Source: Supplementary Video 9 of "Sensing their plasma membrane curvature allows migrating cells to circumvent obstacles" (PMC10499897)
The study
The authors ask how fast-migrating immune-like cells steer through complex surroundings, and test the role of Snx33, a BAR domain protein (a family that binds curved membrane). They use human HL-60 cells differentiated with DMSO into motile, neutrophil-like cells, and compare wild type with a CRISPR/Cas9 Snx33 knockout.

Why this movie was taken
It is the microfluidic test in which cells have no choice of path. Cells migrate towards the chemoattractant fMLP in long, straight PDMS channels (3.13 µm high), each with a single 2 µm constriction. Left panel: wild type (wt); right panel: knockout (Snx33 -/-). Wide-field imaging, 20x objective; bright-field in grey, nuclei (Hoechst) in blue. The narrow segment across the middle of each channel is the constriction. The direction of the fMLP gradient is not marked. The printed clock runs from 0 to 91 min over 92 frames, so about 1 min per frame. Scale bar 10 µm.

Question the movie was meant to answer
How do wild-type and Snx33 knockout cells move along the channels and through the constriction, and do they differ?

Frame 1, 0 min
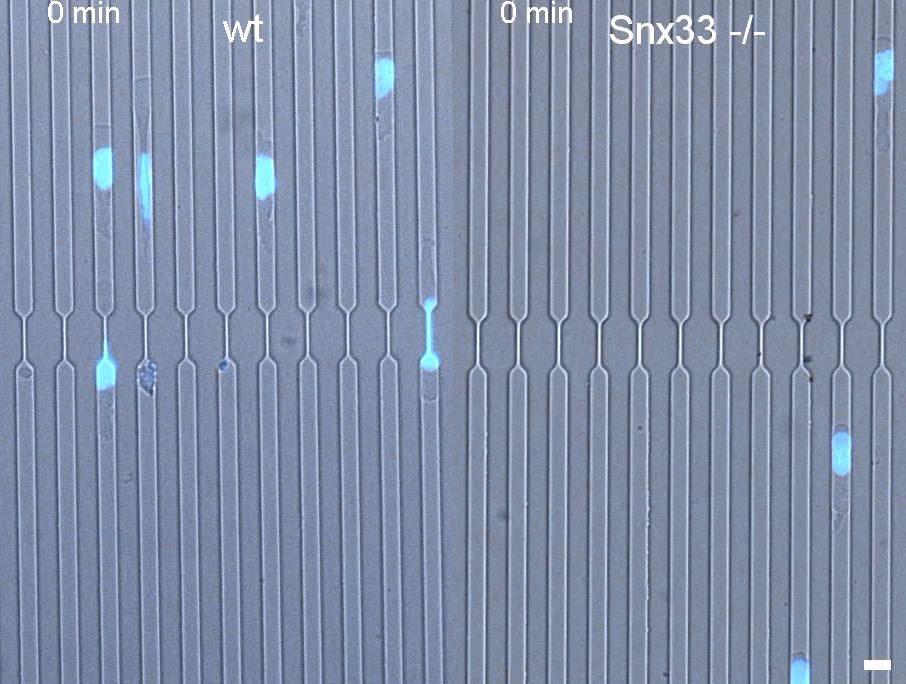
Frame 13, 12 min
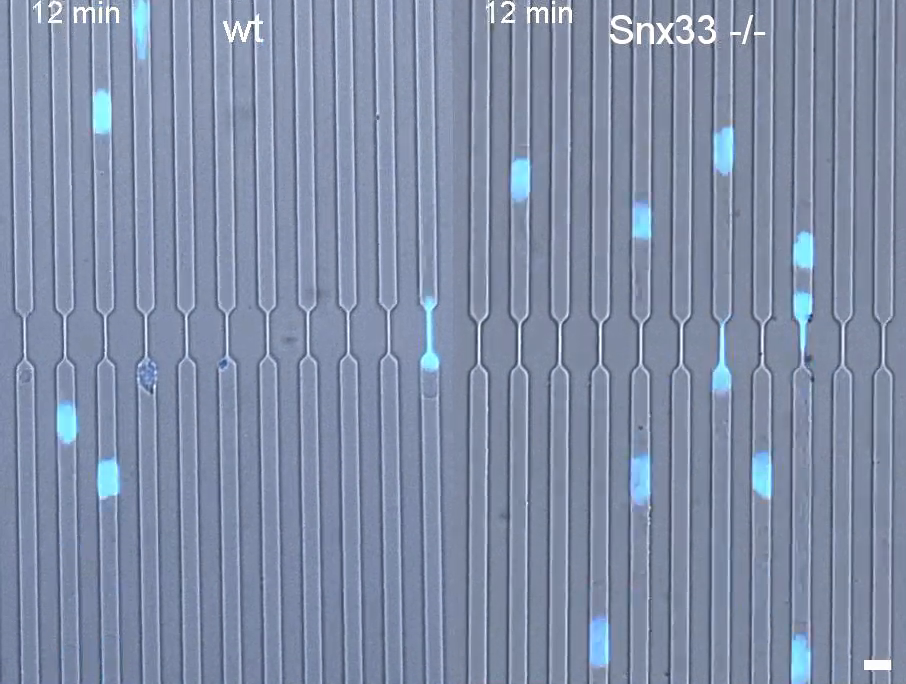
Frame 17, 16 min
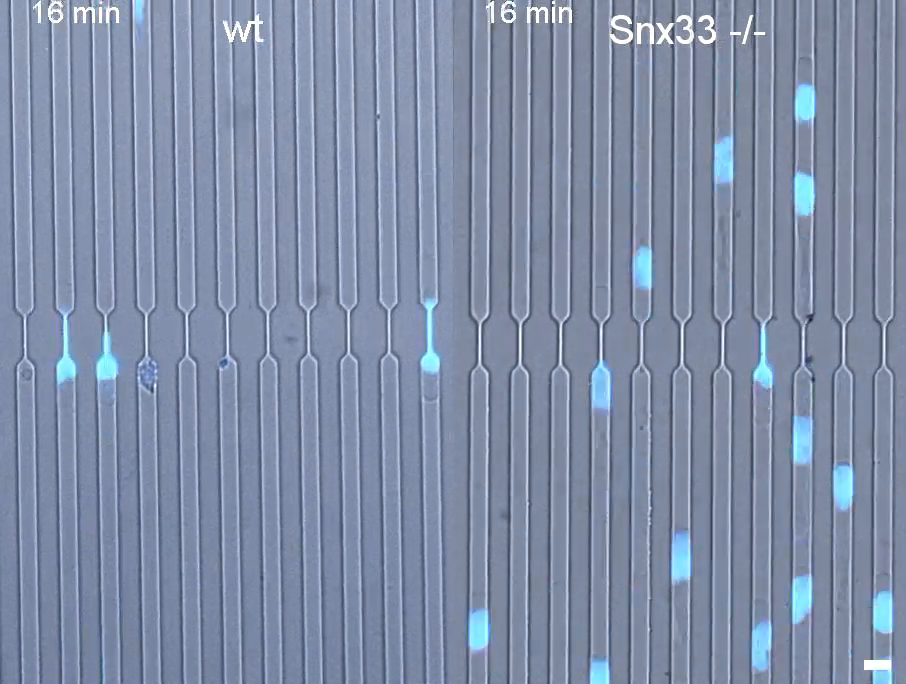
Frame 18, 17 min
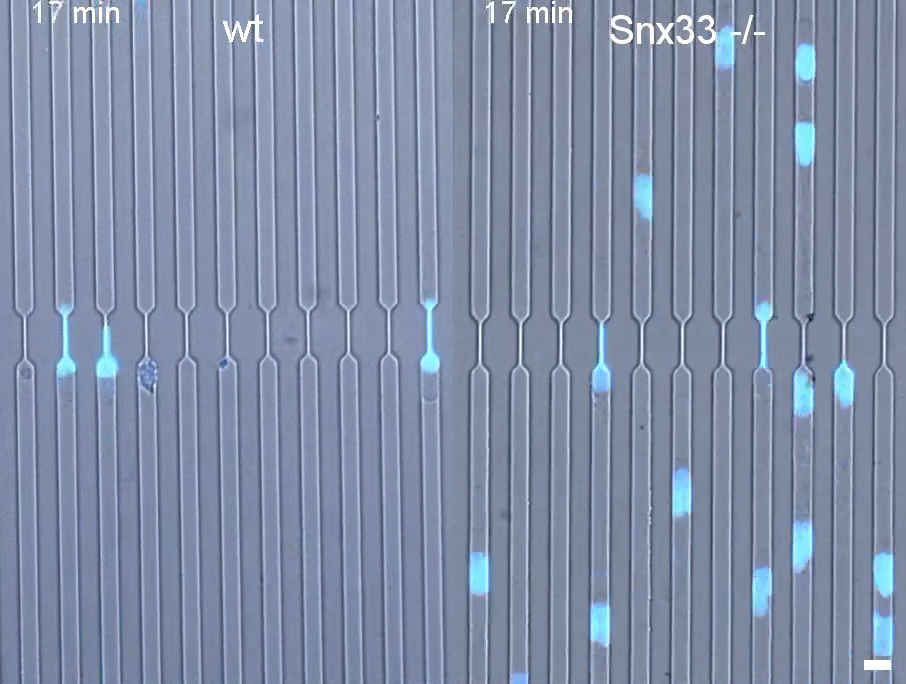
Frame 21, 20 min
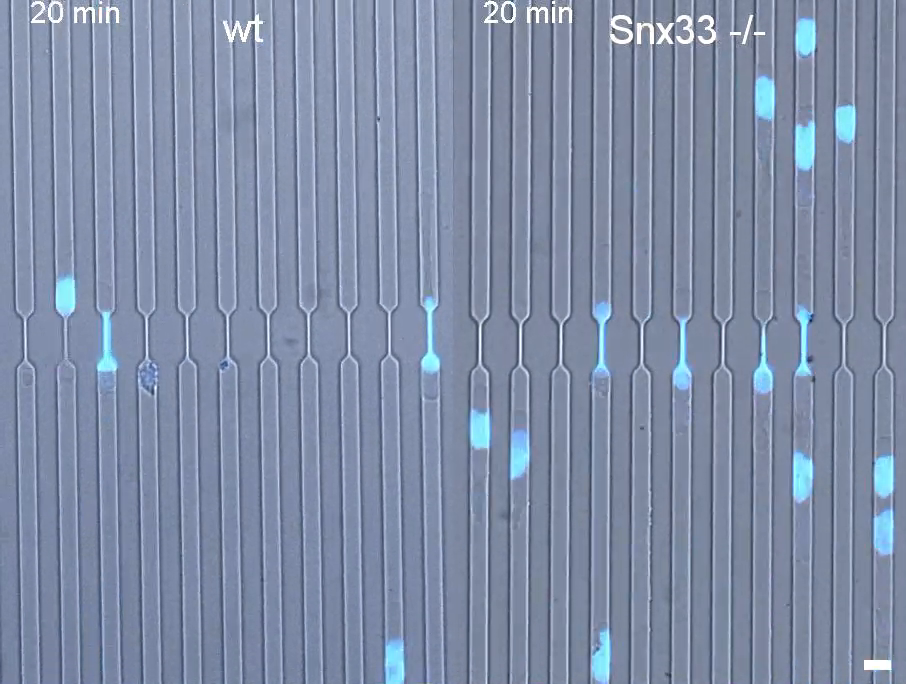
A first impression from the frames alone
Knockout nuclei occupy the neck for less time, although approach speeds match. Measured in my notes: median neck time about 3 min for roughly 50 knockout transits against about 7 min for 11 wild-type transits. Median approach speeds are about 21 (wild type) and 22 (knockout) µm per minute. A protein expected to help shape membrane seems, if anything, to slow squeezing. Inference: without Snx33, front protrusion through the neck, rear contraction or nuclear compliance may be altered. With one field per genotype, a small difference in neck width, nuclear size or debris could also explain it.

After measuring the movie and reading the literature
Cells lacking Snx33 squeeze through necks faster
In this movie, nuclei of neutrophil-like cells lacking the membrane-binding protein Snx33 spend about 3 minutes in a 2 µm neck (47 passages), against about 7 minutes for 8 passages of normal cells, a difference the source paper already plots from far more cells.

Three tests could not be run on this movie: Snx33 rescue in the neck, imaging of WAVE2 or actin there, and repeats in more devices. The cause is therefore untested; what follows concerns one field per genotype.

A cell crossing a 2 µm neck has to draw its nucleus through. The first reader said that knockout nuclei stay there for less time although both genotypes approach equally fast.

The shorter stay is seen. Eight isolated wild-type passages lasted 4 to 20 min (median 7) and 47 knockout passages 1 to 9 min (median 3), p = 8e-5. All 8 wild-type passages took at least 4 min, but so did 16 of 47 knockout passages, so the groups overlap. The difference survives channel averaging (p = 0.0013), removal of debris channels and changes of threshold. I had left out crowded or cut events; not all the wild-type ones were long, and one was an ordinary 6 min passage. With every complete event kept, the medians are 6 and 3 min, p = 0.00085.

Equal approach speed is not established. For single nuclei the speeds are 18.2 and 22.1 µm per minute (p = 0.20), with a ratio anywhere from 0.88 to 1.69; with all tracks knockout cells are faster, p = 0.035. Adjusting dwell for approach speed still leaves a difference, but only four wild-type passages could be paired.

Nuclear length and stain content do not differ, and followers pass no faster than leaders. The knockout necks look 0.2-0.3 µm wider; the main channels also look wider, which suggests focus. Among knockout necks width does not predict dwell, but none is as narrow as the wild-type ones, so this stays open.

The source paper already reports the result: Fig. 4b, 234 wild-type and 158 knockout cells, p = 2.2e-16, with text citing this video. Its wild-type median, read by eye, is about 3 min, so this field probably exaggerates the gap. The authors argue for stronger propulsion through less restrained WAVE2, and report unchanged nuclear stiffness, against the reader's nuclear idea. I found no neck rescue in the passages read. Supplementary Fig. 12e was not available.

Nearest other work: dendritic cells need WAVE2 and Arp2/3 in such necks (PMC4796365), while confined HL-60 cells can move without WAVE (PMC6805013). I put the propulsion account at about 60%.

Verdict: a real difference, already the published point of this experiment; nothing new is left in it.

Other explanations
1. Device or focus difference. For: apparent neck width is 0.2-0.3 µm larger in knockout, and passage depends on width in PMC4796365. Against: the main channel also reads wider, suggesting focus; within knockout, dwell does not track width. No knockout neck is as narrow as wt, so it is not excluded. About 20% as an important contributor here.
2. Small, slow wt sample. The wt median here (6-7 min) is above the Fig. 4b wt median, read by eye as about 3 min; knockout (3) is near its plotted 2 min. The movie probably overstates the size, not the direction. About 75%.
3. Simply faster cells everywhere, no neck-specific effect: not excluded. A speed- and length-adjusted dwell ratio of 0.31 (0.19-0.52) and a speed-matched comparison (p = 0.005) favour a neck effect, but only 4 wt transits had a usable paired approach.
4. Smaller or softer nucleus: disfavoured by equal length and flux and the paper's AFM. About 5%.
5. Pushing by followers: leaders and followers have equal dwell. About 3%.
6. Clone effect unrelated to Snx33: untested for this assay. About 10%.

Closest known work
PMC10499897 (source, opened): same cells, device, readout and direction with a larger sample. Nothing is left as new in the dwell result; only 'approach speeds match' would differ, and it is not established.
PMC4796365 (opened, passages): dendritic cells need WAVE2/Arp2/3 for nuclear passage through 2 µm necks; loss rather than gain, no Snx33, perinuclear actin.
PMC6805013 (opened, passages): WAVE and Arp2/3 are dispensable for polarity and movement of confined HL-60 cells; a caution for the WAVE2 account.
PMC10309577 (not opened, abstract opening only): neutrophil nuclear segmentation and passage through narrow channels.

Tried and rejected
Threshold effect; debris at wt necks; curation of events (uncurated p = 0.00085); follower pushing; nuclear size and stain; stage drift (up to 3 px wt, 8 px knockout, corrected). My earlier statement that the excluded wt events were all longer was wrong and is withdrawn. Neck width was tested within knockout (no relation) but remains open between panels.

